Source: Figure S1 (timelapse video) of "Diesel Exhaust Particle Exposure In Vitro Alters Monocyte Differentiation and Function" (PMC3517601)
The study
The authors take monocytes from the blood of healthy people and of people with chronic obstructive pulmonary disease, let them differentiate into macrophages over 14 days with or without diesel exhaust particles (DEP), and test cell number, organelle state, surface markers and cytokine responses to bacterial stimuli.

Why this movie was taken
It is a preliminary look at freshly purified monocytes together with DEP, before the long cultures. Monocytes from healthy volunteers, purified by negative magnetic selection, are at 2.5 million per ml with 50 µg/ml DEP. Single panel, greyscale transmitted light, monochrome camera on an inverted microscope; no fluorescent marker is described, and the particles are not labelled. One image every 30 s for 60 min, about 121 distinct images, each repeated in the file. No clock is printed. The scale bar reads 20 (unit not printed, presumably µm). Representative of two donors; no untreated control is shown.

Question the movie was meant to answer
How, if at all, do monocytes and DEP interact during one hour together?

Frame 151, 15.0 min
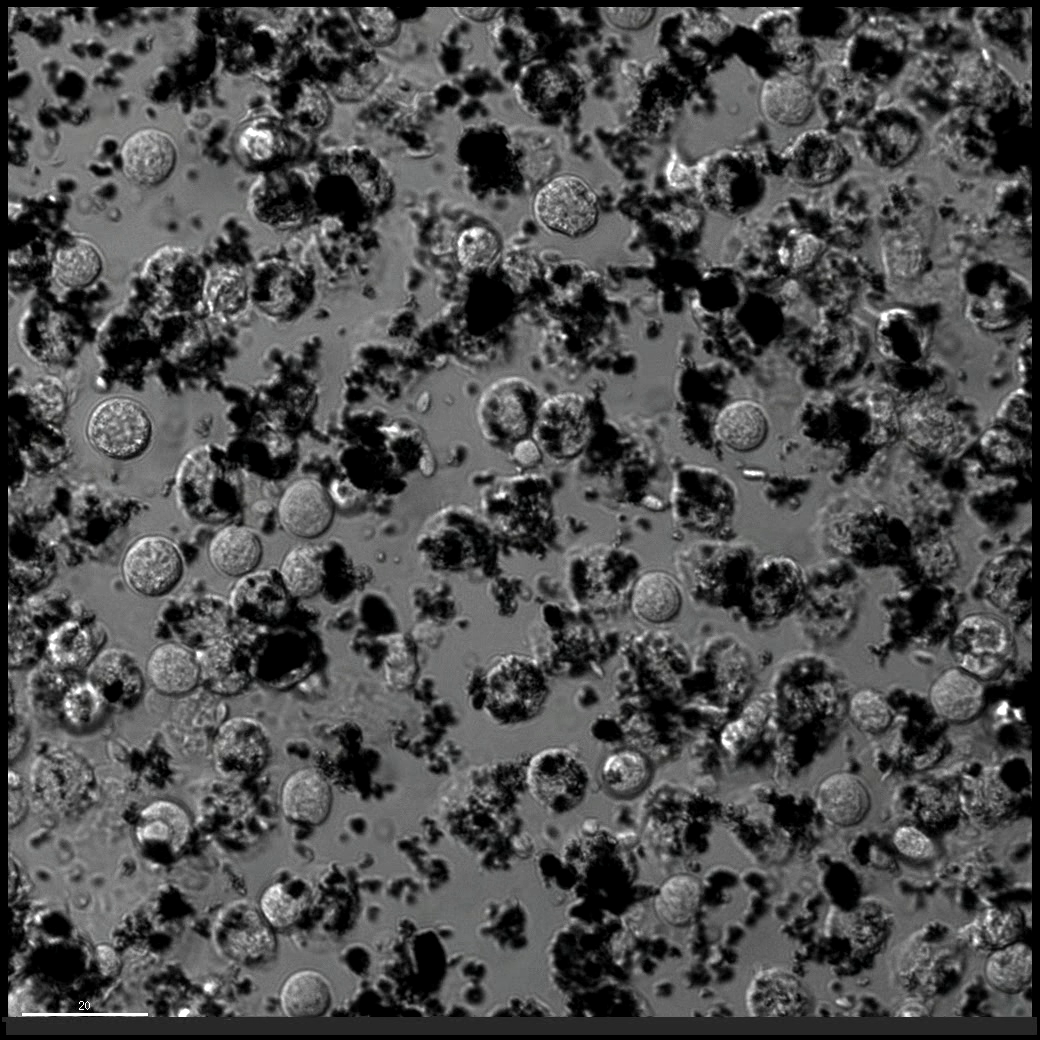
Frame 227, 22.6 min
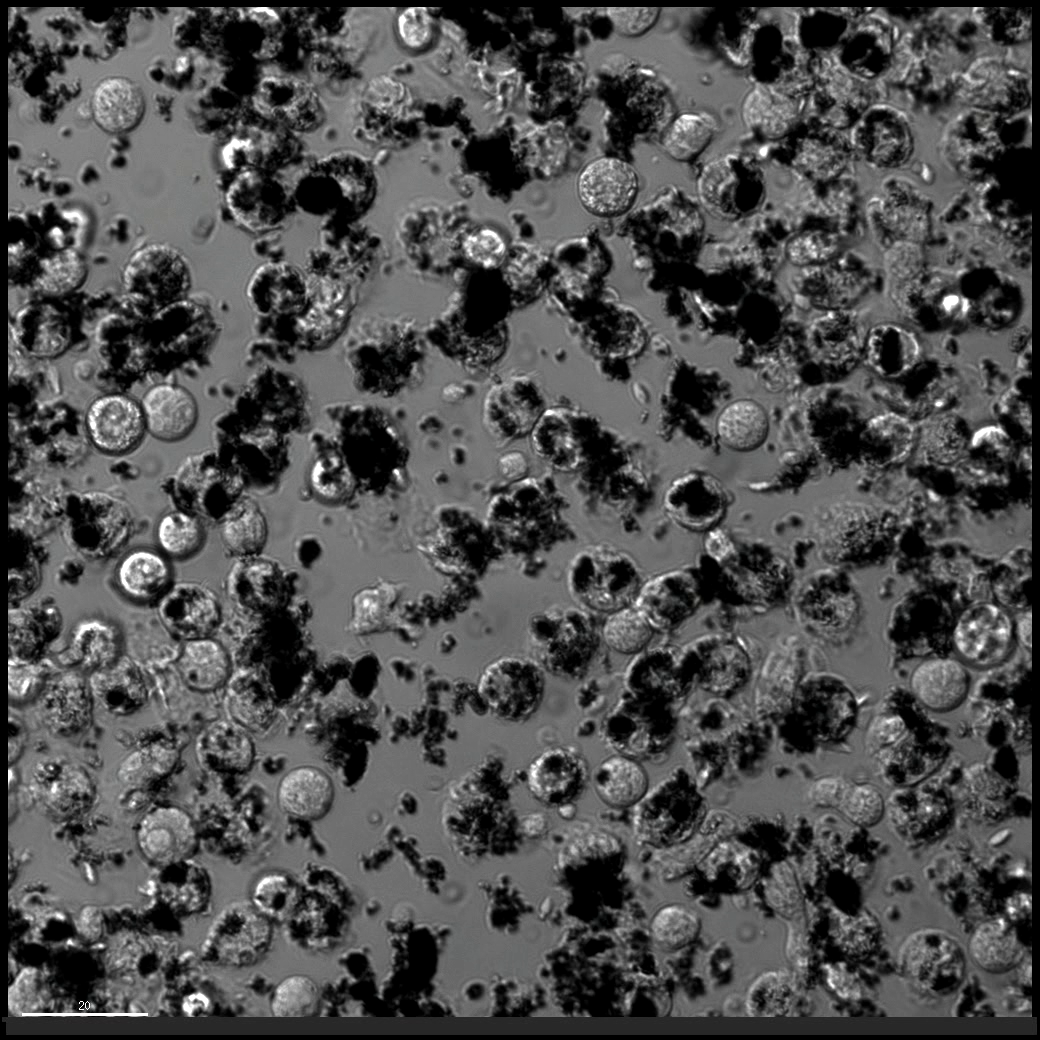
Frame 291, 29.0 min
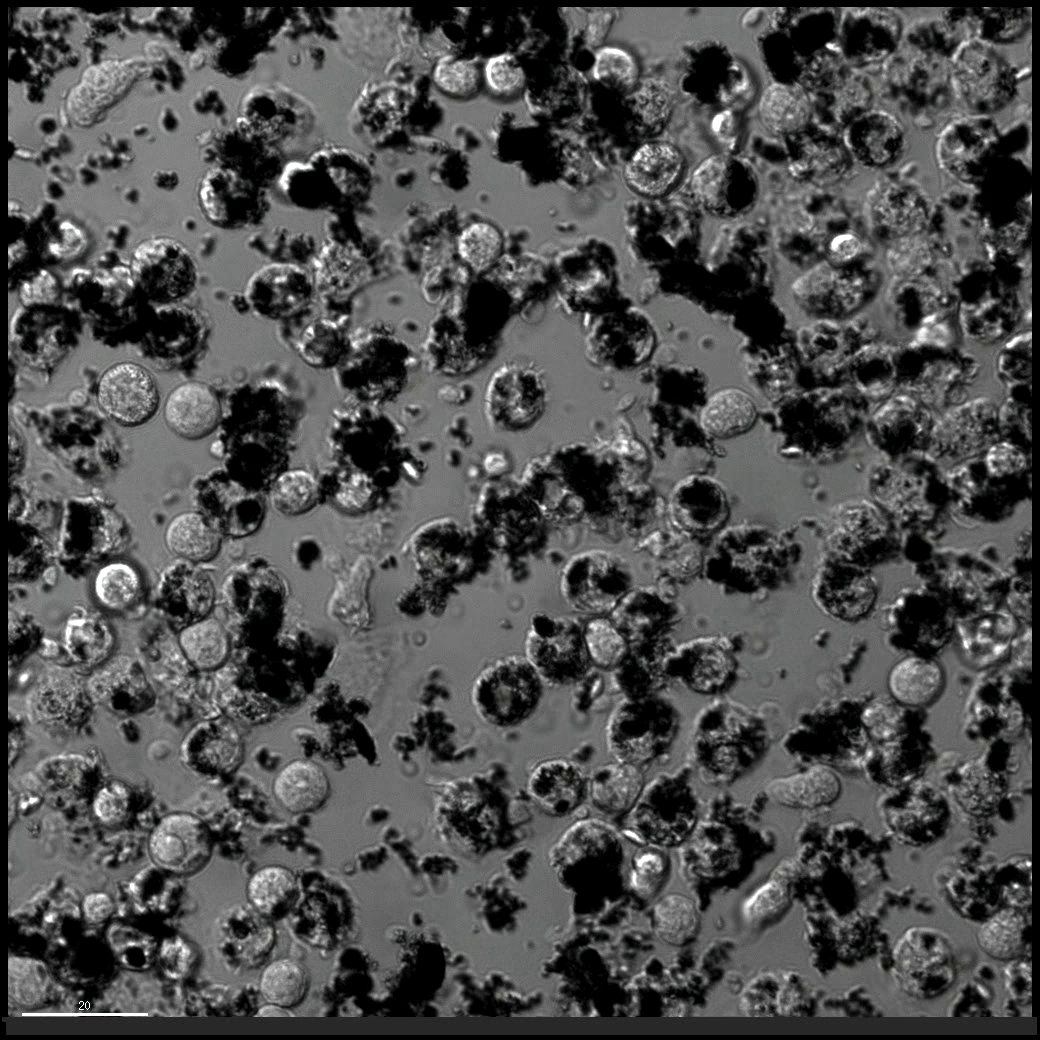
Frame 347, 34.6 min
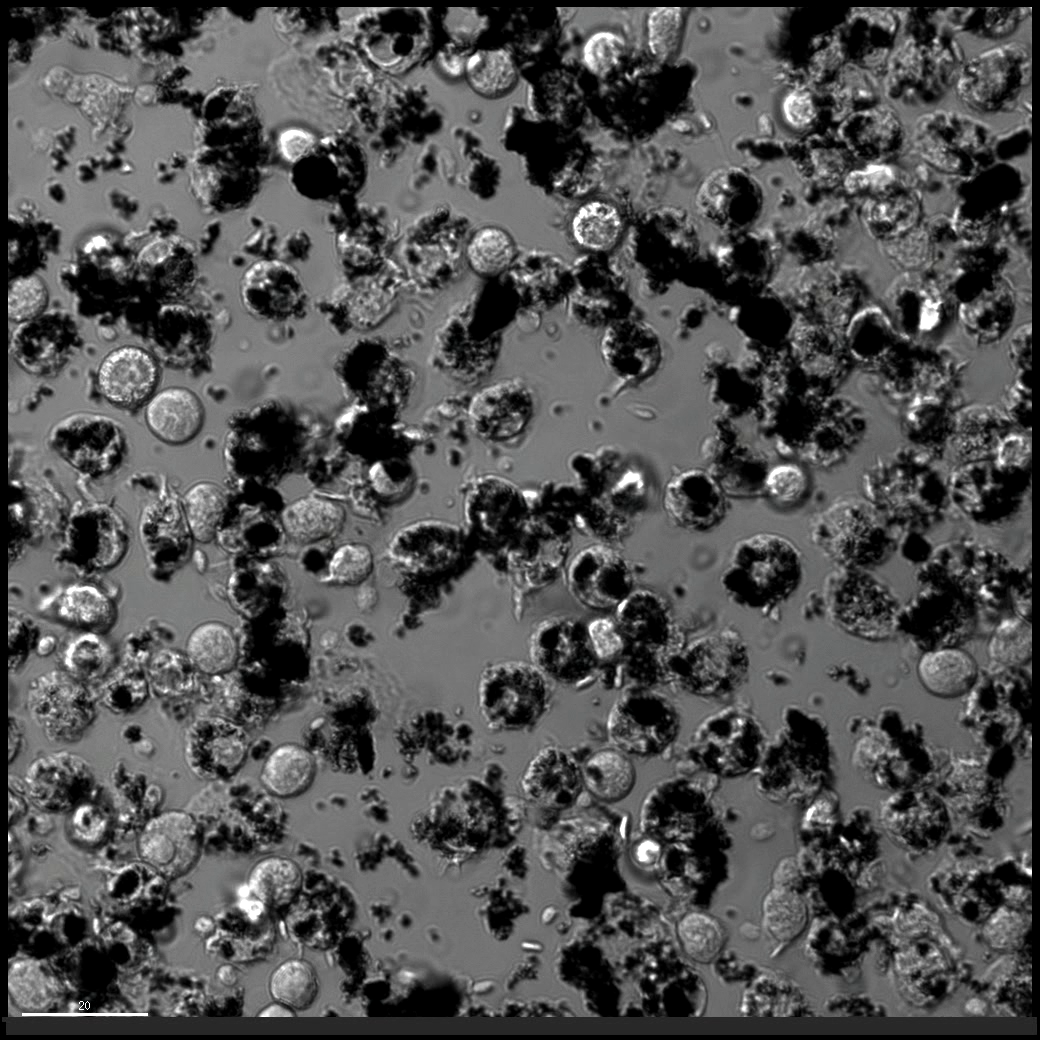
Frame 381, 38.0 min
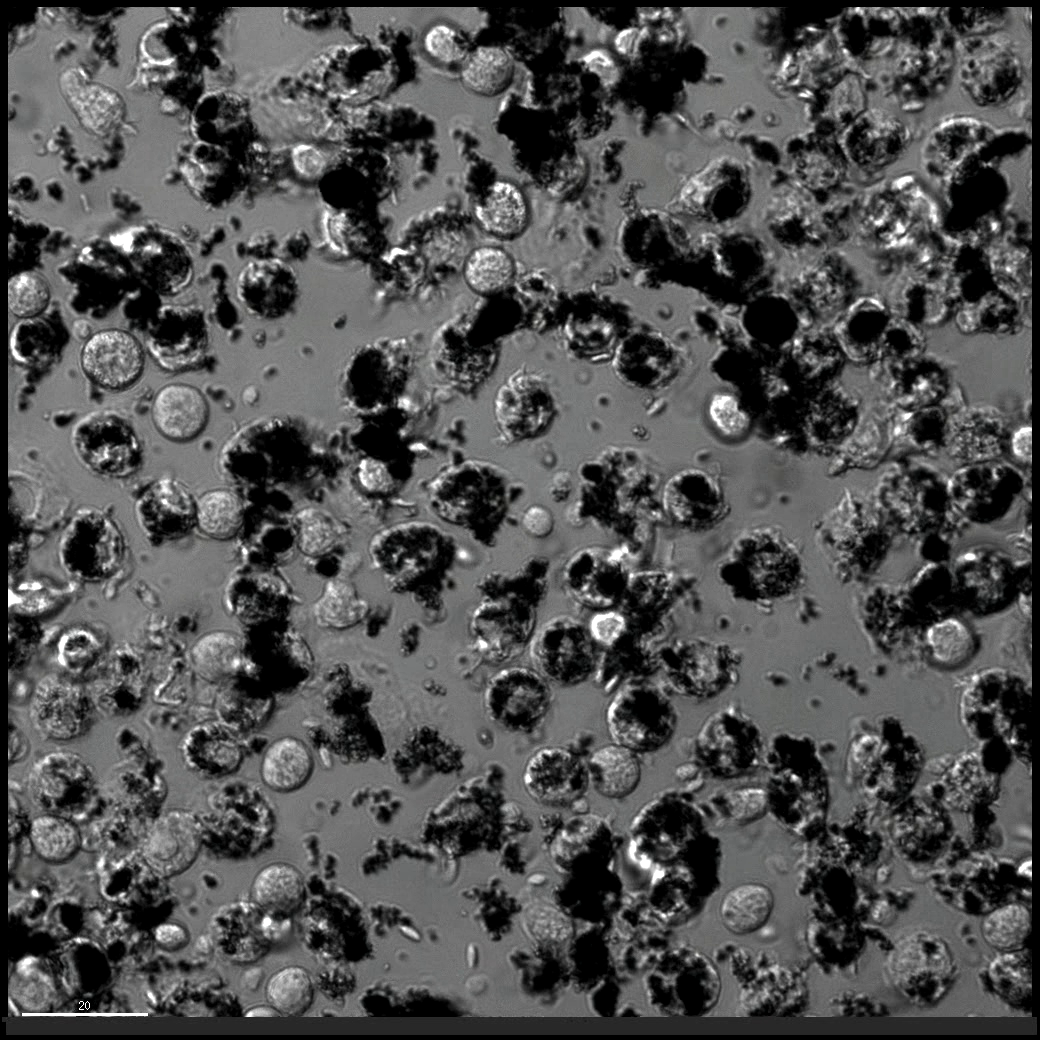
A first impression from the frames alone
One loaded monocyte stays anchored for about 50 min while its soot pattern keeps changing inside a near-constant outline. From about 10 min to the end, apparently the same loaded cell stays within roughly 3 µm of one spot while neighbours crawl past it. Its soot goes from a crescent beside a pale centre (about 14 min), to a ring (about 20 min), to coarse patches (about 30-36 min), then a denser mass. The notes describe loaded cells as continuing to crawl and round up, but this one appears parked while still moving its cargo. If the soot is inside, this could be phagosomes sorted around the nucleus by microtubule motors, and a stationary cell is the best place in the movie to test internalization. Rotation of a surface-coated sphere would also change the pattern.

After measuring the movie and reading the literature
A parked white blood cell rearranges its soot
One soot-laden blood monocyte stays within about 3 micrometres of one spot for 50 minutes while soot darkens its once pale middle; turning in the image plane does not explain this, but slow rolling is not excluded and the movie cannot prove the soot is inside the cell.

What this movie cannot show comes first. There is one focal plane, no membrane or nuclear dye and no drug, so whether the soot is inside the cell, and whether motors move it, is untested. Slow rolling of the cell is also not excluded: my flow test finds that spin plus tilt explains 17% of internal motion, but a simulated see-through ball that really rolls scores only 10-22%, and random rocking by 4 degrees per image loses its pattern about as fast as this cell.

What is seen is narrower and sound. A loaded monocyte in the upper left can be followed through every distinct 30 s image from about 7 min to the end. Its centre stays within 2.6 um of its median place, or 2.2 um after correcting for field drift, with an outline of about 9 um. Meanwhile its soot pattern changes until, at 10 min lag, it resembles itself no better than a mirrored pattern does.

Turning in the image plane does not explain the change: successive images match best within 10 degrees of no turn, with no gain, while a simulated 40 degree turn is recovered 10 of 10 times. A slow net turn of about 25-37 degrees is possible but could not fill a pale core.

The core goes from 14% dark to 90% at 45-50 min, then back to 35%; the rise survives six choices of centre. Loss of soot from the rim is less certain and nearly disappears with one of those choices. Early on, soot over or outside the right edge comes to lie within the outline by about 18 min. Simulated balls merely coated with soot are darker at the rim than in the core, the reverse of this cell, which argues for soot inside or gathered on top. Edge binding, uptake and slow rearrangement is the best reading, at about 55%.

The cell is ordinary here. Of seven other loaded cells chosen by eye, five stay parked and two were badly tracked. Of those five, the core darkens clearly in three, weakly in one, and clears in one.

The paper says only that most visible DEP are phagocytosed or bound within the hour; its still-image file is an unrelated bar chart. Inward phagosome transport in macrophages is well described in PMC5719076. What remains as new is only the setting. A z-stack with membrane and nuclear dyes would settle it.

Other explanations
1. Out-of-plane rolling or rocking of a cell whose soot is already unevenly placed inside: for, the flow and correlation data fit it; against, nothing decisive. About 20%.
2. Soot still on the surface, drawn over or stacked on top (capping or actin flow): for, the right band starts at or outside the outline, the core darkens, and the paper says 'phagocytosed or bound'; against, set-back from the rim late on, though rim clearing depends on centring. About 18%; may occur together with uptake.
3. In-plane rotation as main cause: argued against. A slow net turn is not excluded: summed flow spin reaches -37 degrees and ends at -25, close to the 30-40 degree nominal angles at 10-20 min lags. It cannot fill a pale core. About 2%.
4. Uniformly or half-coated rolling ball: about 2%.
5. Focus or shape change only: single images vary in sharpness (54 min). About 3%.
6. Swapped identity: excluded by the 30 s series.
7. That this cell is special: not supported; 5 of 7 others are parked and their internal flow is similar (1.83-2.74 px against 1.97 px in 5 neighbours).

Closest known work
Nearest, opened in passages: PMC5719076. Phagosomes in macrophages go from edge to nucleus, dynein-driven and size-dependent, 1.9-2.5 um/min. Same: edge-to-centre shift of cargo in a phagocyte. Differs: beads, single tracks, known motor; our mean residual flow of about 0.5 um/min is not a grain velocity. Left as new: only the setting (irregular diesel soot, fresh human monocyte, one cell in detail).
PMC1262770 (opened in passages): in J774A.1 macrophages some ultrafine carbons slow phagosome motion but DEP does not; bulk magnetic signal after 4 h.
PMC3694118 (opened in passages): video of zymosan-loaded human monocytes losing their cargo to other leukocytes; the passages returned do not describe cargo position inside a parked cell.
PMC3517601 (source, opened): uptake or binding, no cargo dynamics.
PMC9862770, PMC1524958 (abstracts only): serial uptake of indigestible spheres; motion of ingested magnetic particles.
No paper found images DEP moving inside one live monocyte, in 7 searches of open papers.

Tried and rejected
Flow fit as a test against rolling: rejected, because a truly rolling see-through ball scores the same low 10-22%; the 71% in a check came from a one-sided model. Rim clearing as a firm result: weakened, because it nearly vanishes with a 4 px centre shift and is small in the wider band. Apparent inward flow of -23% in the first 10 min is not used, since soot starts partly outside the outline. First circle tracker underfitted the outline. Nominal 30-40 degree turns at long lags lie below the mirrored-pattern null. Clean cells as a baseline failed: matches fell to 0.35. Loaded cells L6 and L7 are badly tracked (0.34, 0.57), so their larger shifts are not read as crawling. Single grains merge into saturated black and could not be tracked.

